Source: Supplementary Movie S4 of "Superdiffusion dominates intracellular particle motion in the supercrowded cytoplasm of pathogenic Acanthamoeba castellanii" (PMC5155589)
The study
The authors film living amoebae at high speed, track the cells' own vesicles, vacuoles and granules, and test how cell locomotion, actin, microtubules and myosin II relate to their motion.

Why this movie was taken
It shows one A. castellanii trophozoite on a plastic culture surface, in label-free phase contrast; there is no fluorescent marker. The caption does not name the condition. From the file order it is probably a drug-treated cell, most likely latrunculin A (5 µM, blocks actin polymerization) or nocodazole (40 µM, blocks microtubule polymerization), but blebbistatin (50 µM, myosin II inhibitor) or an untreated cell cannot be excluded. Single panel, scale bar 10 µm. The green strip at the right edge is not explained. Recordings in the study were made at 80 to 99 frames per second for at least 30 s; the file contains many repeated frames, no clock is printed, and the playback speed is unknown.

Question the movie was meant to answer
Under this condition, do the particles inside the amoeba move, does the cell change shape or position, and how?

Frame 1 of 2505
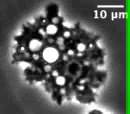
This is a single Acanthamoeba trophozoite, a crawling, feeding cell whose cytoplasm is packed with organelles. Phase contrast makes its watery vacuoles bright and its denser cytoplasm dark. The dense body ringed by a paler zone is most likely the nucleus with its single large nucleolus. The largest vacuole, about 6 µm across, could be the contractile vacuole, which collects and expels excess water, but one frame cannot separate it from a large food vacuole. The rim of a second dark body, probably a neighbouring amoeba, lies just outside one rounded lobe.

In other work on this amoeba, actin fills the spiny acanthopodia, microtubules form loops beneath the cortex (PMC9769910), and myosin-I can carry membrane vesicles along actin (PMC10693453). Cytoplasmic flow and motors can both carry particles, so disabling one component tests what each contributes.

At this moment the cell is spread about 37 µm wide, with a ragged, notched margin, a few blunt projections and no broad, clear leading pseudopod, so it shows no obvious direction of travel. Such an edge would fit a disturbed actin cortex, but an untreated cell with acanthopodia or one partly retracted can look similar, so shape alone does not identify the drug. Vacuoles of many sizes are scattered throughout; whether they move, the following frames must show.

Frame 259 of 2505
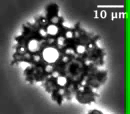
The amoeba is moving cargo inside a body that stays put: its vacuoles shift while its margin keeps almost the same lobes and notches, with no new pseudopod and no retraction. Several vacuoles 2-4 µm wide creep roughly 0.5-0.9 µm, gradually and in different directions. One in the upper cytoplasm drifts away from the largest vacuole toward the margin, the big one on the opposite flank edges the other way, and one beside the nucleus moves slightly toward it.

Such divergent paths argue against one bulk stream driven by crawling. The steadiness of some drifts hints at local pulling, probably by motors on microtubules or residual actomyosin, though random jostling in crowded cytoplasm remains possible because the elapsed time is unknown.

A small vesicle near the nucleus becomes a doublet; a neighbour may have come into focus, so this is not evidence of division. The largest vacuole neither moves nor clearly fills or empties, leaving its contractile role untested.

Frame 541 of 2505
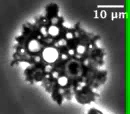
The amoeba keeps stirring its organelles locally while the cell stays put: its lobes and notches barely change, and no leading pseudopod forms. A cluster of vesicles beside the largest vacuole pivots gradually through roughly 60° yet hardly travels, holding together as it turns. Its members are probably tethered or wedged together and turned by uneven pulling, local shear or thermal jostling.

Near the nucleus, the doublet shortens into one round spot. Two vesicles may have fused, but one turning behind the other would look the same. Nearby vesicles brighten or appear, probably by moving in depth into focus.

The upper vacuole that had drifted toward the margin now moves back inward about 0.5 µm. That reversal weakens the earlier hint of steady pulling and fits random or alternating forces, without identifying the drug. The nucleus shifts only slightly, and the largest vacuole neither empties nor clearly swells.

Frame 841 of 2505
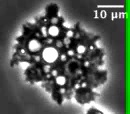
The amoeba's organelles keep shuffling past one another inside a stationary body, and some neighbours now part. Beside the largest vacuole, the vesicle group that had pivoted as a unit opens up: one member moves about 1.5 µm away while its small companion stays closer to the vacuole and dims, probably sinking out of focus. My earlier suggestion of tethering now looks weak; any link was loose or temporary. Two touching vesicles below the nucleus also separate gradually, leaving a clear gap.

The upper vacuole reverses again, moving about 0.7 µm back toward the margin. The vacuole below the nucleus reverses too: after edging toward the nucleus it drifts a similar distance away. Such back-and-forth, uncoordinated paths fit fluctuating forces in a crowded, yielding cytoplasm better than sustained directed transport, though brief motor pulls could contribute.

The nucleolus shifts only about 0.4 µm and the nucleus's pale rim blurs, probably through slight tilting or a depth change. The margin barely changes, so this stirring does not require crawling.

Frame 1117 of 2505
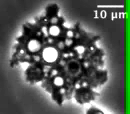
The amoeba's organelles now exchange partners as well as positions, while the cell stays anchored. Between the largest vacuole and the nucleus, a dim vesicle stretches and a small spot parts from it. The spot then slides into contact with the brighter vesicle nearer the nucleus, and the two briefly look like one rod before showing as two touching spots. Two separate vesicles meeting therefore explains the rod better than one vesicle stretching. Whether the spot pinched off the dim vesicle or was only hidden behind it cannot be told. A vacuole nearby gains a small point on one side: a local tug, probably, or a vesicle pressed against it.

Two greyish vesicles above the nucleus shift roughly 0.8 µm in a similar direction, so immediate neighbours can share a local push or flow, whereas the vacuole below the nucleus keeps drifting away from it, another 0.8 µm. That continued drift keeps slow pulling possible alongside random agitation.

The nuclear rim sharpens again, supporting a passing tilt or depth change. The largest vacuole stays in place, so neither emptying nor crawling accompanies this stirring.

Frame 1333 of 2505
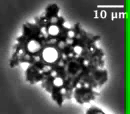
The amoeba's organelles keep sliding past their neighbours with no crawling: the margin holds its outline. The pointed vacuole beyond the nucleus shifts about 0.9 µm toward its former point, which shortens and disappears as the vacuole rounds up. A faint spot is left just off that side, so the point was probably a small vesicle overlapping the vacuole, though a brief tug that released it is also possible.

The two spots beside the nucleus separate further, to about 2.6 µm between centres, so they are now clearly distinct vesicles. Below the largest vacuole, a small vesicle travels farthest, about 2 µm in a fairly consistent direction, brightening as it probably rises into focus. Smaller bodies meet less drag, so random forces could move it this far, but a brief motor-driven run is also possible.

The nuclear rim blurs again, suggesting repeated tilting or depth shifts. The largest vacuole stays almost fixed and does not empty.

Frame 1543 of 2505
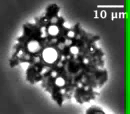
The amoeba moves a small neighbourhood of organelles together while the rest of the cell stays put. The formerly pointed vacuole beyond the nucleus drifts about 1.4 µm toward the largest vacuole, slowly and in one direction. It grows a point on that leading side again and then rounds up. Three smaller vesicles nearby shift roughly 0.7-1.3 µm in a similar direction, yet the nucleus and largest vacuole barely move. A local flow or yielding of the cytoplasm between them probably carries the group. The recurring leading point would fit a pull on the vacuole, though an overlapping vesicle could still mimic it.

Elsewhere motion differs. The vacuole below the nucleus, which had been drifting away from it, reverses and returns about 0.7 µm. Beside the 4-µm vacuole nearest the tip lobe, a vesicle pair turns upright as its lower member brightens. Below the largest vacuole, a small vesicle and its greyish neighbour become one elongated body, by fusion or overlap. The margin forms no pseudopod, so crawling does not drive this local drift, but the drug remains unidentified.

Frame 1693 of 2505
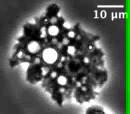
The amoeba keeps carrying a local group of organelles in one direction. The formerly pointed vacuole beyond the nucleus creeps another 1.2 µm toward the largest vacuole, about 2.5 µm over two intervals. Two greyish neighbours follow a similar course, so a persistent local flow or yielding of the cytoplasm still fits, probably on top of random jostling. The vacuole gradually turns from round to nearly square, with a faint extension on its nuclear side. Dense neighbours pressing on it, or pulls at several points, could deform its membrane, but an adjoining vesicle may contribute.

The vacuole below the nucleus continues its return, moving oppositely by about 1 µm, while smaller vesicles beneath the nucleus move toward it. One straight, cell-wide stream cannot explain this. A weak circulation could, because its opposite sides run in opposite directions, but so could independent pulls. The elongated body below the largest vacuole becomes lobed, which favours overlapping vesicles over completed fusion.

The margin forms no pseudopod and the largest vacuole does not empty, so internal transport still proceeds without crawling.

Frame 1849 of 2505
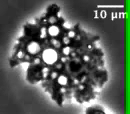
The amoeba sustains its local drift: the formerly pointed vacuole creeps steadily another 1.8 µm toward the largest vacuole, over 4 µm across three intervals. That persistence is hard to explain by random jostling alone and favours a lasting local flow or pull, though not its source. The vacuole also looks smaller, from about 3.2 to 2.8 µm across, while larger vacuoles keep their size and focus.

The faint extension on the vacuole's nuclear side lengthens, then remains behind as a separate greyish vesicle. It was therefore probably a neighbour in contact, but a bud or pinched-off tether would look similar and might help explain the shrinkage. Below the largest vacuole, the lobed body resolves into two spots, further weakening fusion. Two greyish vesicles nearby do the reverse, meeting to form an elongated pair with a visible internal boundary, so they touch or overlap without evident fusion.

Vesicles beneath the nucleus travel another 1-1.4 µm toward the vacuole below it, which has almost stopped. The largest vacuole and the big one on its far side now creep together, 0.2-0.3 µm away from the tip lobe. The margin barely changes, so transport remains independent of crawling.

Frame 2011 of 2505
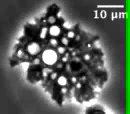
The amoeba still carries the formerly pointed vacuole steadily toward the largest one, adding about 2.1 µm, its fastest step so far, for a total near 6.5 µm in four intervals. The two now almost touch, but both outlines remain intact. The vacuole first becomes angular with a trailing corner, then a faint spot parts from that corner and the vacuole rounds up at only about 2.3 µm across. A snagging neighbour that let go would explain the corner. Shedding membrane and fluid would explain the smaller size too, though sinking out of focus could contribute.

Two vesicles below the nucleus also continue about 1 µm toward the vacuole below it, so persistent drift occurs at more than one place. The largest vacuole and the big one beyond it slide together another 0.3 µm away from the tip lobe. This favours lasting local flow or pulling over random jostling alone.

Above the largest vacuole, the touching pair merges into one bright spot as its dimmer partner fades; fusion is possible, but slipping behind or out of focus fits equally well. Beside the nucleus, a small companion pivots around its neighbour. The margin barely moves, so these currents are not driven by crawling.

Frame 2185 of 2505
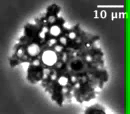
The amoeba now routes the travelling vacuole around the largest one instead of merging with it. It advances another 1.2 µm, slower than before, but its path bends along the larger vacuole's flank while a dark strip of cytoplasm still separates them. Late in the interval it draws out a point on its trailing side. Drag or a lingering attachment behind it could cause that, as could an overlapping vesicle.

The largest vacuole is not a fixed obstacle. It slides about 0.3 µm away from the tip lobe, and the big vacuole beyond it about 0.5 µm the same way, while the nucleolus shifts 0.5 µm farther from them. The two vacuoles therefore pass each other, as if neighbouring parts of the cytoplasm were flowing in different directions.

Above the largest vacuole, the supposedly merged spot grows a dim lobe, so fusion now looks less likely, although this could be a different neighbour. Near the 4-µm vacuole by the tip lobe, a rod-like body develops a waist and looks like two touching vesicles. Beside the nucleus, the pivoting pair lines up and dims into one elongated shape, probably by overlap and a depth change.

The vesicles below the nucleus slow to about 0.5 µm or less, so that drift is fading. The cell still does not crawl.

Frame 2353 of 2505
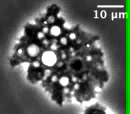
The amoeba keeps carrying its travelling vacuole around the largest one, another 1.8 µm, so it now lies more than 9 µm from where its steady drift began. It stays close to the larger vacuole's flank without fusing, and its movement picks up again, so the earlier slowing was not arrest. Its trailing point shrinks late in the interval, as if drag or an attachment eased, while a dim vesicle overlaps its outer side. The largest vacuole itself keeps sliding the other way, 0.3 µm, together with the big one beside it.

Ahead of the traveller, the supposedly merged spot spreads and dims, then resolves into two faint bodies about 3 µm apart. Fusion there now looks unlikely: two vesicles probably overlapped, then slid apart and sank out of focus, perhaps displaced by the arriving vacuole. The waisted rod near the 4-µm vacuole by the tip lobe likewise opens into two round vesicles with a gap between them, showing two bodies in contact rather than one membrane.

Beneath the nucleus, vesicles shift under 0.6 µm. The margin changes little, so the cell still rearranges its organelles locally without crawling.

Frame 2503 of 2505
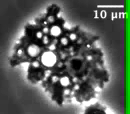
The amoeba ends the movie still moving cargo without crawling. The travelling vacuole slips another 0.6 µm around the largest one, noticeably slower, and finishes about 10 µm from where its steady drift began. It is now wedge-shaped, and a dim strand trails behind it, lengthening gradually. That fits a tether stretching as the vacuole advances, but a dim vesicle in contact could look the same, as earlier trailing extensions did. The largest vacuole's own slide also slows, to 0.2 µm, so the drifts fade together.

Ahead of the traveller, a faint vesicle brightens and resolves into a stacked pair, probably by rising into focus, while vesicles beside the nucleus dim. The nucleus shifts only slightly, but its pale zone widens and sharpens and its nucleolus gradually looks triangular. An irregular nucleolus tilting or changing depth is most likely, though cytoplasm pressing on the nucleus could contribute.

The main lobes remain recognizable and the largest vacuole has not emptied. Since the start, however, the lobe facing the neighbouring dark body has withdrawn about 1.2 µm, and that body has advanced about 2 µm toward it. Transport therefore persists without locomotion, combining local jostling with sustained drifts. This movie cannot separate motors from local flow or identify the drug.

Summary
This trophozoite keeps rearranging its organelles inside a nearly stationary body. In early frames (1-841), vacuoles and vesicles shift by about 0.5-1.5 µm, often reversing, pivoting or separating, as expected for fluctuating forces in crowded cytoplasm. The vacuole below the nucleus, for example, moves toward it, away (541-1333) and back (1333-1693). From about frame 1333 more persistent drifts appear. One vacuole beyond the nucleus travels about 10 µm toward and then around the largest vacuole by frame 2503, fastest between 1849 and 2011. Vesicles beneath the nucleus drift about 2.5 µm between 1693 and 2011, then slow. Several apparent fusions later resolve into separate vesicles.

The largest organelles join in: from about frame 1543 the largest vacuole and the big one beside it slide together about 1.5 µm away from the tip lobe, and the nucleolus shifts almost 2 µm over the whole movie, roughly oppositely. The margin remodels by only about 1 µm and forms no leading pseudopod. Local flow, motor pulling and random agitation could all contribute. In other work, Acanthamoeba myosin-I moves membrane vesicles along actin (PMC10693453), so myosin II is not the only candidate.

No clock is printed. If the file keeps the recording rate of 80-99 frames per second, it spans about 25-31 s and the travelling vacuole averages roughly 0.7-0.8 µm/s.

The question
The movie answers the descriptive question clearly. Particles move throughout, by amounts ranging from under 1 µm to about 10 µm, with both back-and-forth and persistent paths (frames 1-841, then 1333-2503). In another movie of this study (S2) the cell's vacuoles stay fixed within about 0.05 µm, so such motion is not an imaging artefact. The cell does not relocate: its main lobes hold their places from frame 1 to 2503, with slow local changes. One corner extends about 1 µm, mostly before frame 1333, and the lobe facing a neighbouring dark body withdraws about 1.2 µm. Organelle transport therefore does not require locomotion here.

It answers the mechanistic question only partly. With no named condition or reliable timing, it cannot show which cytoskeletal component was blocked, or separate active from thermal motion. Lack of crawling would fit latrunculin. The spiny, notched margin argues weakly against it, because loss of filamentous actin accompanies retraction of acanthopodia in infected cells of this species (PMC9769910).

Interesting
1. The travelling vacuole shrinks from about 3.2 to 2.3 µm between frames 1693 and 2011, just as two greyish bodies part from its trailing side, and then keeps its size. Vacuoles nearby stay in focus and unchanged. It may shed membrane and fluid, or a second vesicle may have overlapped it; sinking out of focus could also contribute. Confidence is moderate for the change and low for the cause; z-stacks with membrane and fluid-phase dyes would test it.

2. From frame 1543 opposite sides of the inner cytoplasm drift in different directions: the traveller crosses above the nucleus, the largest vacuole slides away from the tip lobe, and the vacuole below the nucleus moves back toward it. A weak circulation would explain this, but it accounts for only about a fifth of the motion, so confidence is low. Tracking many particles with microtubule and actin labels, before and after each inhibitor, would separate flow from motor runs.

3. The neighbouring dark body, probably another amoeba, advances about 2 µm while the lobe facing it withdraws. Contact avoidance is possible, but coincidence is equally likely with one case. If it is an amoeba in the same drug, its edge can still move. A wider field would show this.

4. The largest vacuole never empties; its apparent diameter changes only from about 6.1 to 5.9 µm. It could be a digestive vacuole, or a contractile vacuole filmed for less than one cycle. Longer imaging under altered osmolarity, with a contractile-vacuole marker and a fed fluid tracer, would test its identity.

